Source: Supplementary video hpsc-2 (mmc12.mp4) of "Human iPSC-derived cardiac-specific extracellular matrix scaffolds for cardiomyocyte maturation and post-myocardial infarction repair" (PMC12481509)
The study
The authors grow sheets of human fibroblasts on finely grooved PDMS, remove the cells to leave an extracellular matrix (ECM) scaffold, and culture human iPSC-derived cardiomyocytes on it. They compare ECM from iPSC-derived cardiac fibroblasts, adult primary cardiac fibroblasts and dermal fibroblasts, with collagen-I-coated cover glass as a control.

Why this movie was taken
It is one of a set of replicate videos of living cardiomyocytes after 7 days on each substrate, used for image-correlation measurement of deformation. The label "hpsc-2" most likely means replicate 2 on iPSC-cardiac-fibroblast ECM; the caption does not spell this out. Single panel; it looks like transmitted light with no fluorescent marker, although the methods call the videos confocal. No pacing is mentioned for these videos. No clock or scale bar is printed; frame interval is not stated. Analysed images were 704 × 532 µm, but this file may be cropped differently. The first frame is dark, perhaps a fade-in. Many frames are duplicates.

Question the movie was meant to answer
Do the cells on this substrate move, and if so with what rhythm, extent, direction and uniformity across the field?

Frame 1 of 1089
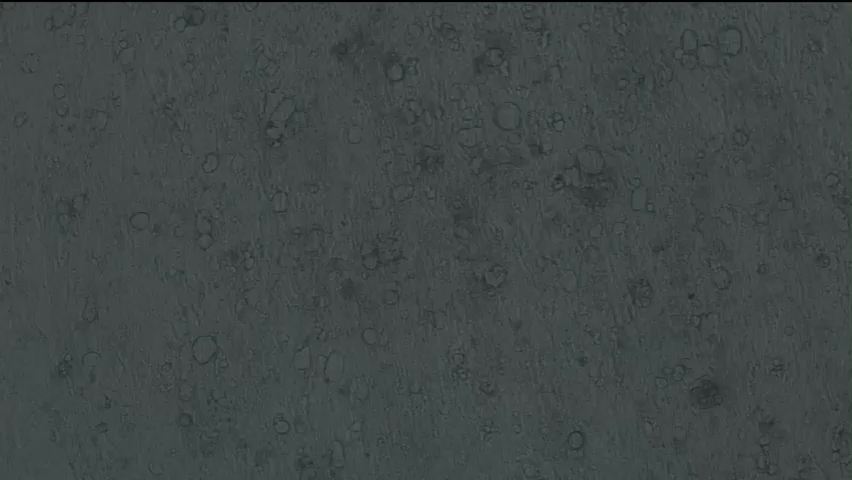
This is a sheet of human iPSC-derived cardiomyocytes after a week on a cell-free matrix, probably one laid down by iPSC-derived cardiac fibroblasts. In such cells, an action potential opens L-type calcium channels, the calcium that enters releases more from the sarcoplasmic reticulum, and myosin then pulls on actin in the sarcomeres until SERCA and the sodium-calcium exchanger clear the calcium again. Immature iPSC-cardiomyocytes usually fire without pacing, and gap junctions can spread each impulse so that neighbours shorten together. Integrins hold the contractile apparatus to the matrix, so aligned fibres can steer both myofibril orientation and the axis of shortening. The movie tests whether this sheet beats, and how regularly, how far, in which direction and how uniformly.

The layer looks nearly continuous, and its fine texture shares one dominant axis, as expected if the cells follow the aligned matrix, although unlabelled contrast cannot separate cell edges from matrix fibres. Scattered round, sharply outlined bodies and darker clumps are probably loosely attached or dying cells, blebs or vacuoles, and aggregates; they can serve as landmarks for displacement. A single frame cannot tell rest from contraction, and its darkness is probably a fade-in rather than anything the cells are doing.

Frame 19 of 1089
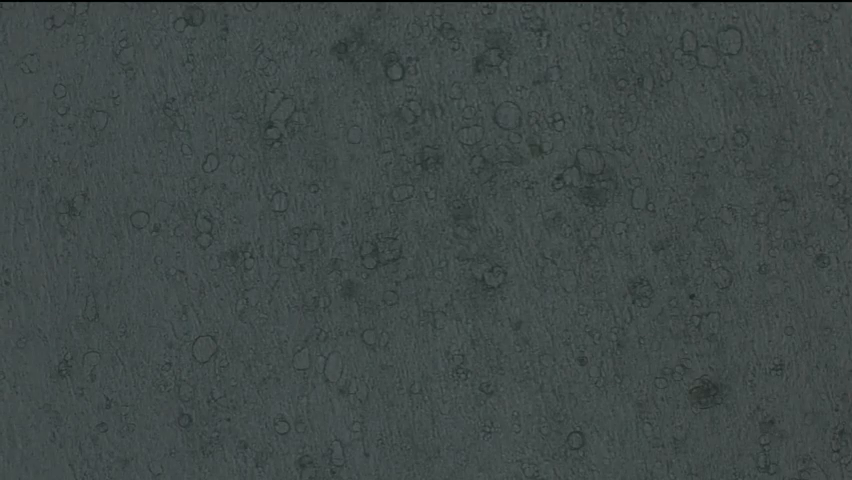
The sheet appears to relax from a contraction already under way when the recording opens. Over roughly the first ten frames the clear body beside the largest ring, the small rings near it and the surrounding layer slide back along the aligned texture, and from about frame 11 to frame 19 they stay still. The shift is small, but it is shared across the field and differs in direction from patch to patch, as expected when matrix-anchored cells let go of neighbours they had pulled on. The opening images are heavily compressed, so the exact time course of this recoil is uncertain.

The likely process is the end of a beat: cytosolic calcium falls as SERCA and the sodium-calcium exchanger clear it, cross-bridges detach, and the stretched matrix and cells return the layer to its resting length. Calcium is not imaged here, so that chain is inferred from how cardiomyocytes work. A single recoil does not yet show a rhythm; the still state from frame 11 gives the baseline against which the next contraction can be judged.

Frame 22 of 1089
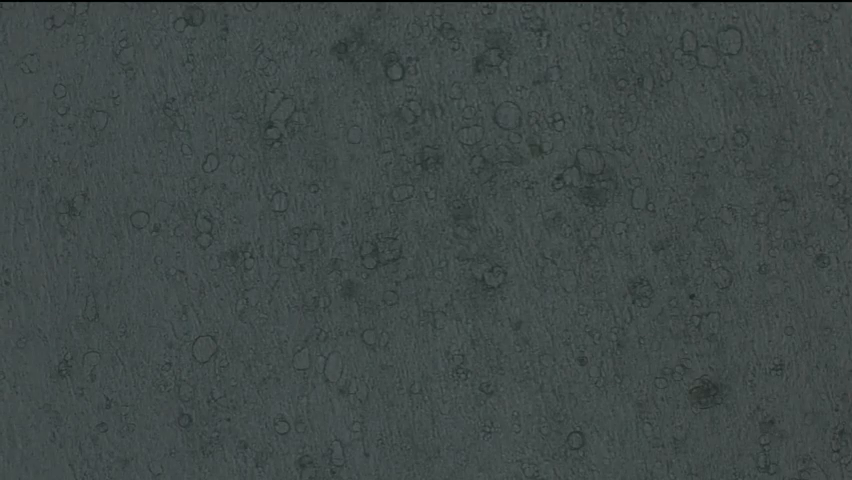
The sheet stays at rest, with no contraction in these three frames. The cluster of large rounded bodies, the dark aggregate beside it and the aligned texture around them keep the positions they reached after the opening recoil, with no shared shift along the matrix axis and no local pull between neighbours.

The cells are therefore most likely in diastole, with few cross-bridges attached and the matrix holding the layer at its resting length. Three frames, some of them duplicates, are far shorter than a typical pause between spontaneous beats, so this says nothing about rate. It does support the resting baseline: the layer is not drifting or creeping on its matrix.

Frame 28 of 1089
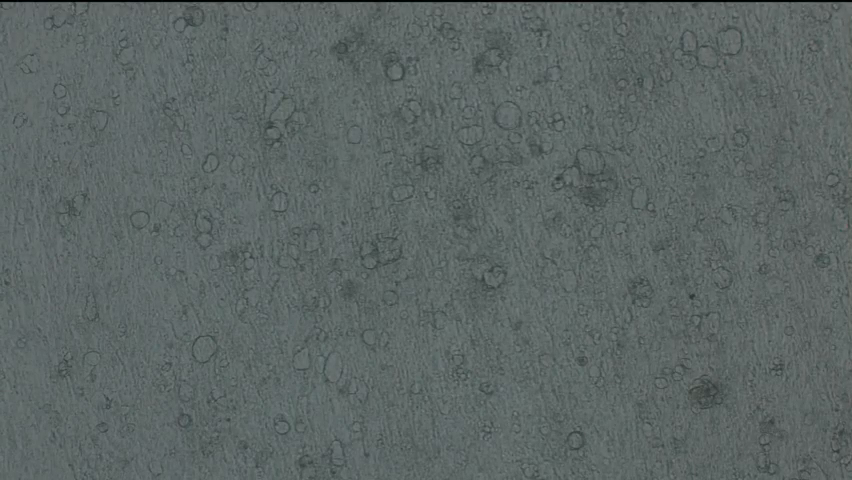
The sheet remains at rest: the dark aggregates, the rounded bodies and the small dense spots keep their mutual spacing, and the aligned texture between them neither shortens nor shears. The whole field brightens in one step without any landmark moving. Contraction would displace the cells, so this is a change in illumination or exposure, or a fade-in, and not a calcium-triggered beat.

The cardiomyocytes are therefore still in diastole after the opening recoil, with little cross-bridge force beyond what the matrix attachments balance. A pause of under one second, if playback is near real time, is ordinary for spontaneous iPSC-cardiomyocytes, so the next beat may simply not be due yet.

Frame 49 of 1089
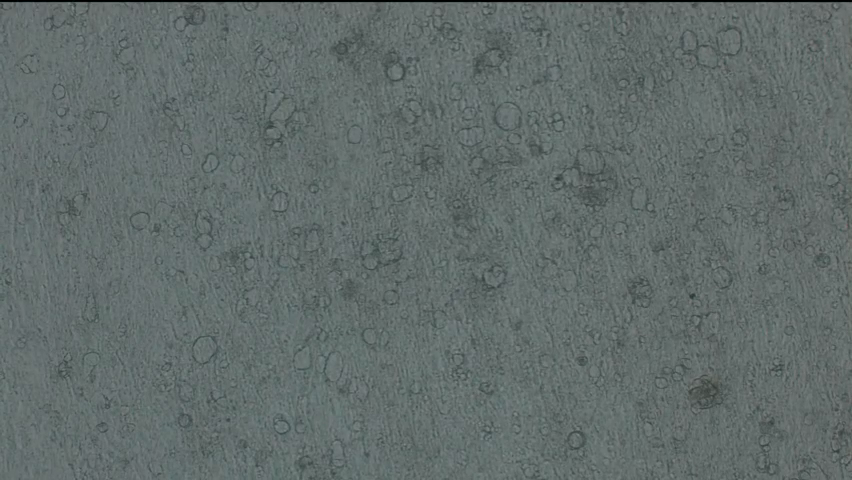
The cardiomyocytes contract at the end of this interval. The sheet lies still until about frame 45; by frame 47 landmarks across the whole field have shifted, and by frame 49 the shift is larger. The clear body beside the largest ring slides along the matrix axis, while patches elsewhere in the layer move the opposite way, so the motion is cells pulling on one another and not a slide of the whole field. The excursion is tiny: the body that moves most travels about a twentieth of the largest ring's width, and most of the layer much less.

The onset takes no more than a few frames, about 0.2 seconds if playback is near real time. That speed fits a twitch driven by an action potential, with calcium release recruiting myosin in many cells together, although neither voltage nor calcium is imaged. The near-simultaneous start over the field points to electrically coupled cells. The slight brightening in this interval comes in separate steps and does not explain displacements that differ in direction between neighbours.

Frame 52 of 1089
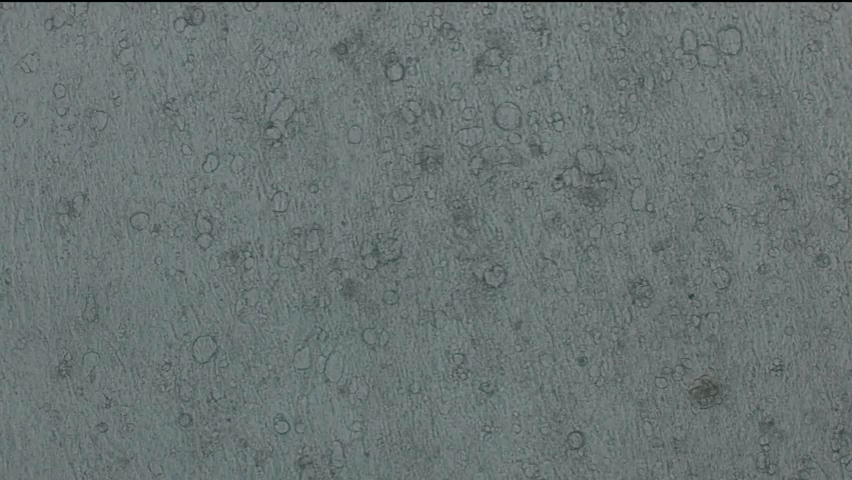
The sheet holds its contraction: landmarks stay displaced by about the same amount, with neither further shortening nor recoil. The spacing between the oval body, the touching pair beside it and the small aggregate looks constant only because all of them are being held in their contracted positions.

Myosin in the pulling cells is therefore probably still bearing load against the matrix and against stretched neighbours, the plateau of the twitch. Three frames are about a tenth of a second if playback is near real time, and the recording shows the same image for several frames at a stretch, so a small change of force within this window would not appear. The slightly brighter, crisper texture is an image change and does not report tension.

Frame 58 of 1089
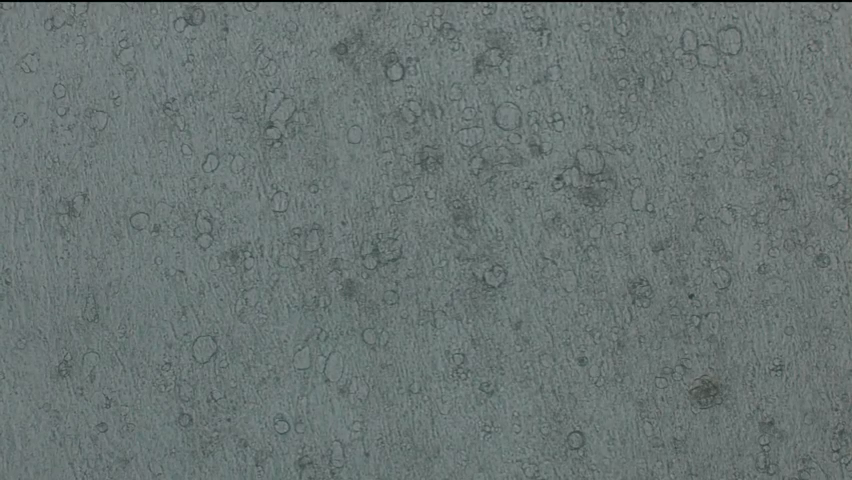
The cardiomyocytes are still contracted. Landmarks across the field remain away from their resting positions throughout, and the excursion is about the same as, or slightly larger than, at frame 52, with no recoil yet. The ring-shaped body, the textured aggregate beside it and the small dense spots keep the same mutual spacing because the pull on them is being sustained.

The sheet has now held its shortened shape for about ten frames, 0.3–0.4 seconds if playback is near real time. That is a reasonable length for a twitch plateau in iPSC-cardiomyocytes, in which released calcium keeps thin filaments switched on until it is cleared. Since the layer as a whole neither gathers in nor slides, active patches are probably shortening against neighbours that lengthen, so much of the force is balanced within the sheet and by its adhesions to the matrix.

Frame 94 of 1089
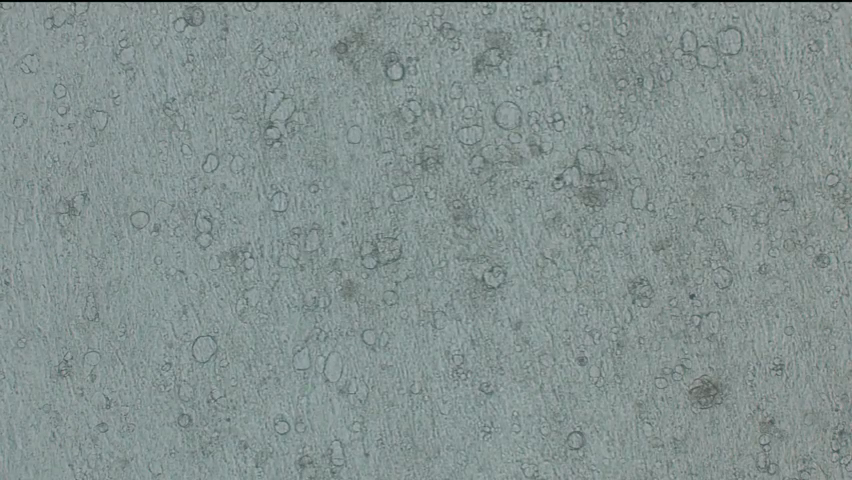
The sheet relaxes, then rests. Just after frame 58 the landmarks recoil about halfway, by frame 65 most of the excursion is gone, and from about frame 67 the layer lies at its resting length. The clear body beside the largest ring slides back along the matrix axis, and patches that had moved the other way return too.

This is probably calcium clearance and cross-bridge detachment, with recoil of stretched cells and matrix restoring the shape. The return to the same positions shows that the earlier shift was elastic and reversible, a beat and not drift or detachment. From first movement to rest the beat lasted about 20 frames, 0.7–0.8 seconds if playback is near real time.

The field also brightens sharply as relaxation begins. The two coincide by chance of exposure or fade-in: brightness stays up after the cells have returned to rest.

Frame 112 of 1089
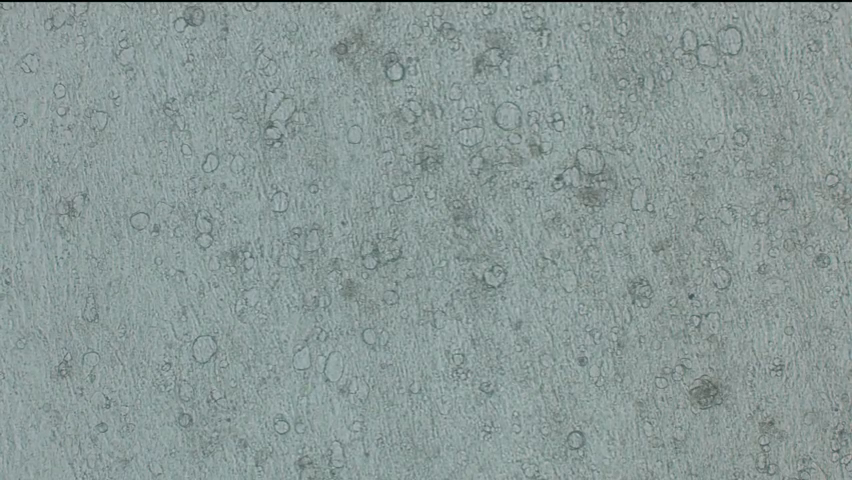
The cardiomyocytes beat again. From about frame 101 the cells near the group of large clear rings at one end of the fibre axis are already moving, while those at the far end have hardly stirred; by frame 107 the whole field is at full excursion and it holds there to frame 112. This order suggests an impulse entering from the ringed end and passing along the sheet within about 0.2 seconds, if playback is near real time. In other iPSC-cardiomyocyte sheets, spontaneous excitation likewise starts in one region and spreads across the layer (PMC7511828). Voltage is not imaged here, and so few distinct images per beat give no conduction speed.

The multi-lobed cluster near the centre changes outline because the layer beneath and around it is moving: it is carried sideways and along the axis by a small fraction of its width together with its neighbours. This is the second full contraction, about 60 frames after the first, so the sheet has an interval of 2.0–2.4 seconds.

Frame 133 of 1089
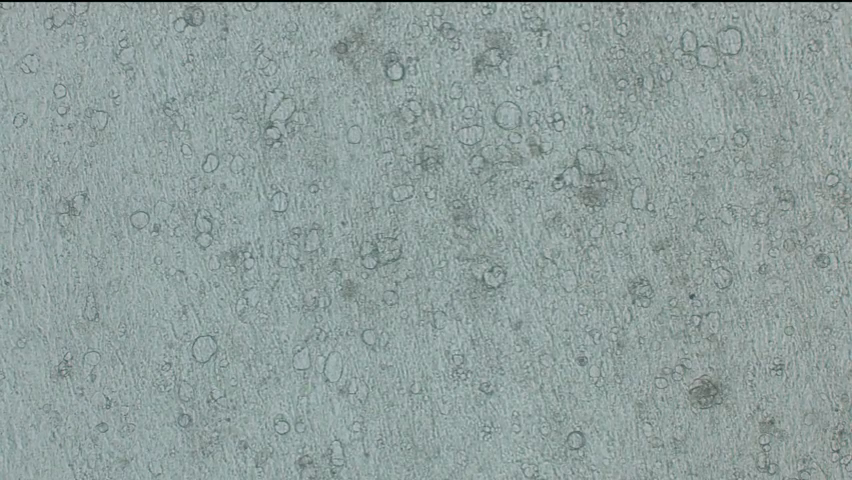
The sheet relaxes from its second full beat. The excursion starts to fall just after frame 112, is down to about a quarter by frame 119, and is gone by about frame 123; the layer then rests to frame 133. The large ring-shaped body, the neighbouring ovals and the small dense spot return to the positions they held before the beat, and the central multi-lobed cluster regains its earlier outline as the tissue around it recoils.

Calcium removal and cross-bridge detachment are the probable cause, with elastic recoil of matrix and stretched cells completing the return. As in the first beat, relaxation is slower than onset: the sheet reached full excursion between two successive distinct images but needs two or three to come back. That asymmetry is usual for cardiac twitches, in which calcium is released faster than it is cleared. The matching recovery also shows no residual tension building up between beats.

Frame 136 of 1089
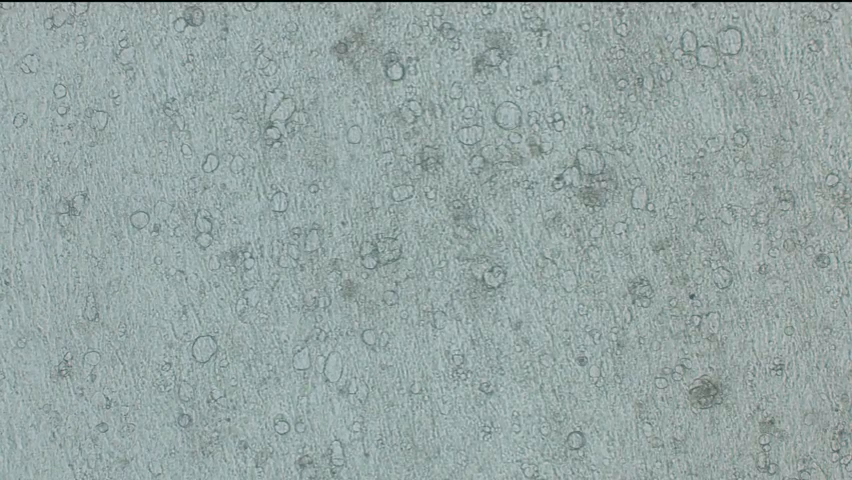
The cardiomyocytes are at rest between beats. Around the centre of the field the multi-lobed cluster, the ring-shaped body beside it, the small beaded group and the dense round spot keep their resting spacing both along and across the matrix axis, as they have since the last relaxation.

In this phase calcium is probably low, few cross-bridges are attached, and the pacemaking cells are depolarising toward their next spontaneous action potential, although none of this is imaged. The slightly brighter, crisper texture comes without displacement and does not mark the start of a twitch. Three frames add little, but they fit a pause that should last about another second if the interval between the first two beats is repeated.

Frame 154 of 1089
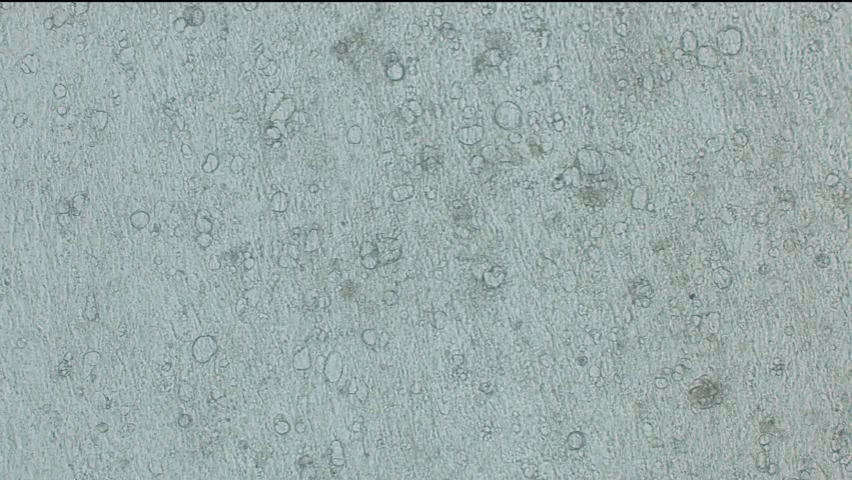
The sheet remains in diastole. The dense round spot, the ring-shaped body beside it, the granular aggregate and the oval cell with its small attached sphere hold their resting spacing, and the aligned texture between them neither shortens nor recoils. The slight change in crispness carries no displacement.

The layer has now been at rest since about frame 123, a little over a second if playback is near real time. That is longer than the contraction that preceded it, so most of each cycle is spent relaxed. Spontaneous iPSC-cardiomyocytes often show such a pause, in which slow depolarising currents bring the leading cells back to threshold; which cells lead, and by which current, cannot be told without a voltage or calcium reporter. With two full beats about 60 frames apart, the next would be due shortly.

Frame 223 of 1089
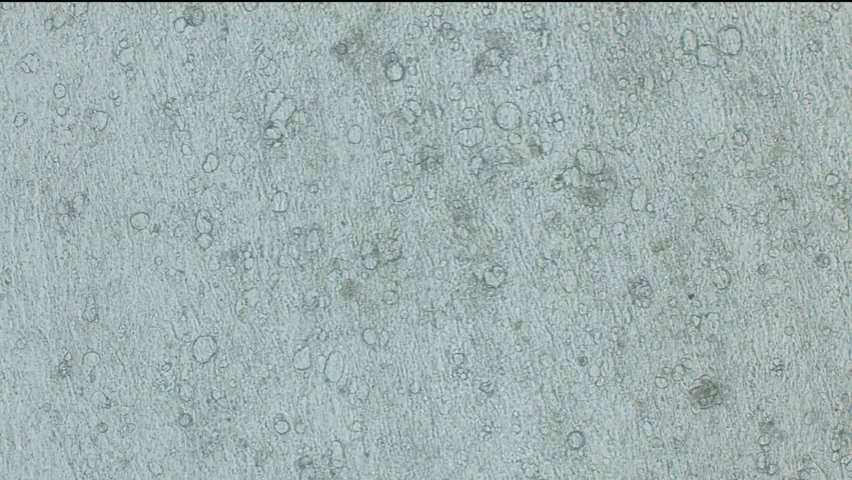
The cardiomyocytes beat twice here. The third contraction reaches full excursion at about frame 161 and is over by about frame 175; the fourth arrives at about frame 215 and is still being held at frame 223. Since the first full beat the intervals have been about 60, 54 and 54 frames, so the sheet fires steadily about every two seconds, near 30 per minute if playback is near real time.

Before the third beat, the cells near the large clear rings at one end of the fibre axis again moved first, while the far end was still at rest. Repeating the same order favours a fixed leading region with conduction through coupled cells over independent twitches. Each beat also reproduces the same map of small shifts: the clear body beside the largest ring slides one way along the axis, while the oval with its attached sphere and other patches move by their own amounts and directions. The same cells therefore probably pull, and the same neighbours are stretched, every time.

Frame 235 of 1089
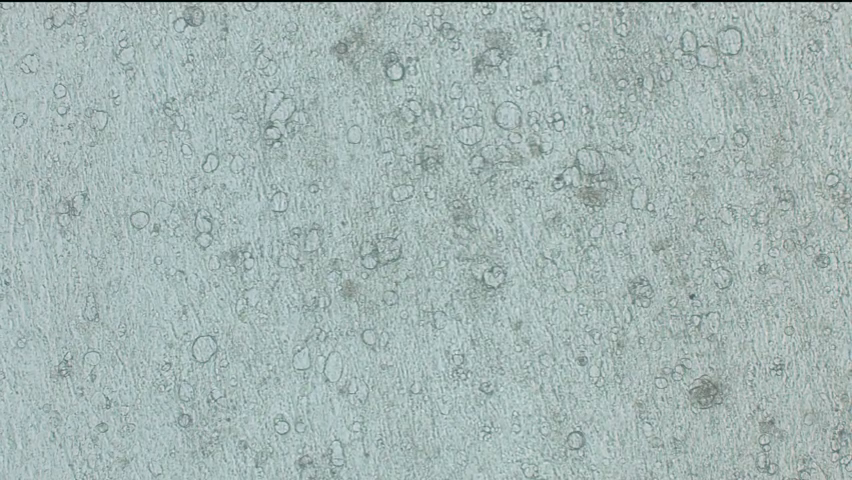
The sheet relaxes from its fourth beat. The excursion is held to about frame 225, falls to less than a fifth by frame 227, and is essentially gone by frame 233. The large ring-shaped body, the four-part cluster beside it, the multi-lobed group and the dark-based aggregate slide back to their resting spacing, each by a small fraction of its own width.

Most of the recoil occurs between two successive distinct images, so it takes no more than about 0.2 seconds if playback is near real time; a small remainder follows more slowly, and it is largest at the end of the field that had been last to move. Calcium clearance and cross-bridge detachment probably set this time course. Brightness rises slightly and settles in the same interval, but it does not return with the cells, so it is a separate image change.

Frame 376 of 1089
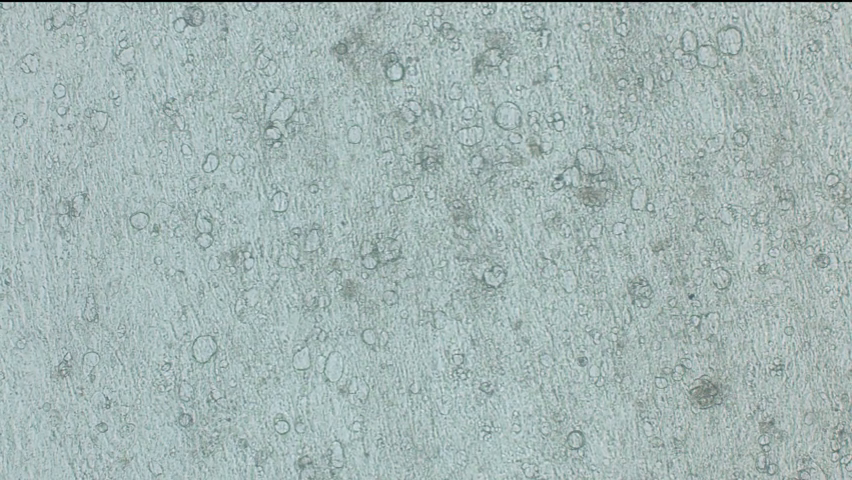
The cardiomyocytes beat three times, at about frames 263, 311 and 371, and frame 376 catches the sheet still contracted. The intervals of 48, 48 and 60 frames average close to the earlier ones, so the rhythm holds near 30 per minute if playback is near real time. Some of the unevenness is set by the recording, which offers a distinct image only about every six frames during a beat.

The beat at frame 263 shows only about half the usual excursion. The ringed end of the field is then almost fully displaced while the far end is well short, so the image probably catches the upstroke and the peak was not recorded; a truly weaker beat cannot be excluded. At frames 365–370, ahead of the third beat, the same end again moves first. Between beats the layer returns to its resting geometry, so there is no sustained contracture, and the vacuolated body with its granular aggregate and the small ovals ride along with the layer and return.

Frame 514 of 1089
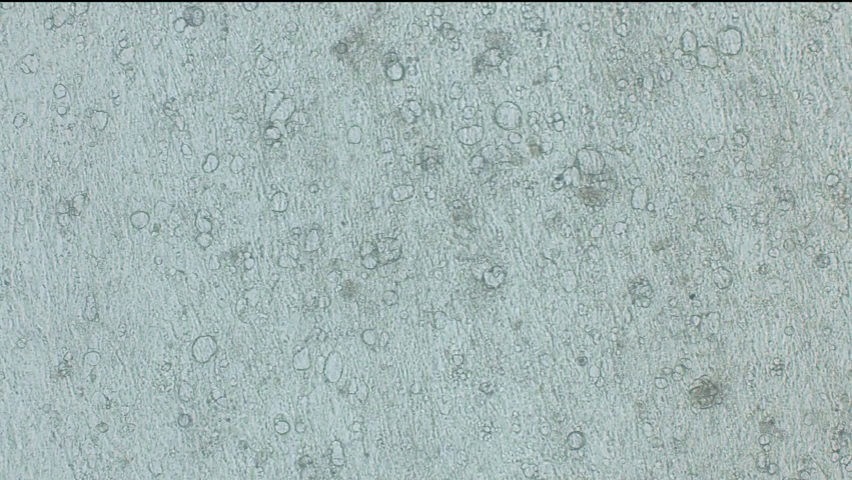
The cardiomyocytes finish relaxing from the last beat by about frame 383, beat twice more at about frames 425 and 479, and are at rest again by frame 514. The two intervals are both 54 frames, so the rhythm is regular to within what the images can resolve.

Both new beats begin in the same place: the cells near the large clear rings have moved by roughly a quarter to a half of their excursion while the far end of the fibre axis is still at rest, and one image later the whole field is displaced. Each contraction is then held for about 12 frames and mostly released within the next image. The direction of movement is mainly along the aligned texture, give or take about 25 degrees, with patches moving in opposite senses so that the field as a whole hardly shifts. This is the pattern expected from anchored cells whose myofibrils follow the matrix, although the myofibrils are not stained here. The unchanged resting baseline argues against slow remodelling or detachment.

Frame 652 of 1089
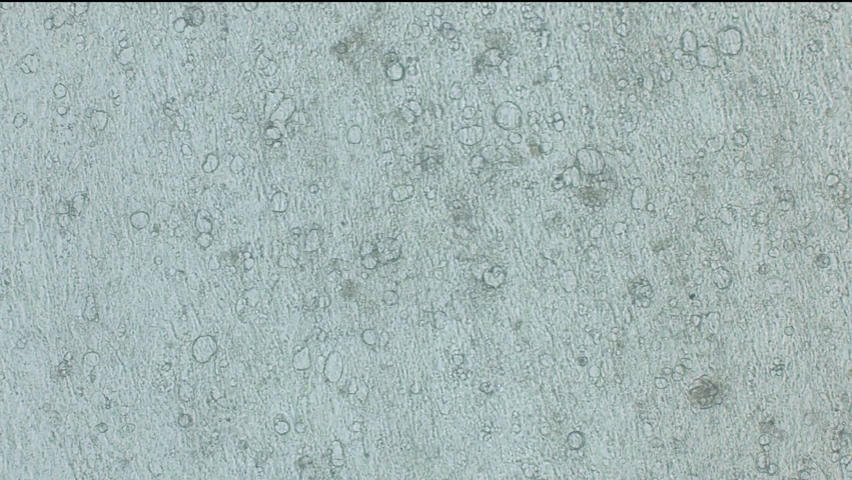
The cardiomyocytes beat three times, at about frames 533, 587 and 641, each 54 frames after the one before, and at frame 652 the third contraction is just ending. The rhythm is therefore steady at about 28–33 beats per minute if playback is near real time at 25–30 frames per second.

In these beats every region is displaced together in the first image after rest, so the spread seen in some earlier beats is finished within about 0.2 seconds. The extent is small and uneven. The clear body beside the largest ring moves most, about 6% of that ring's width; the multi-lobed cluster and the heart-marked body move less than half as far; the small oval toward the other side barely moves. Local shortening along the texture reaches about 3% in a few patches, and neighbouring patches lengthen by about as much, so the net length of the field is almost unchanged. Cells pulling against stretched neighbours and a firmly attached matrix would give this result.

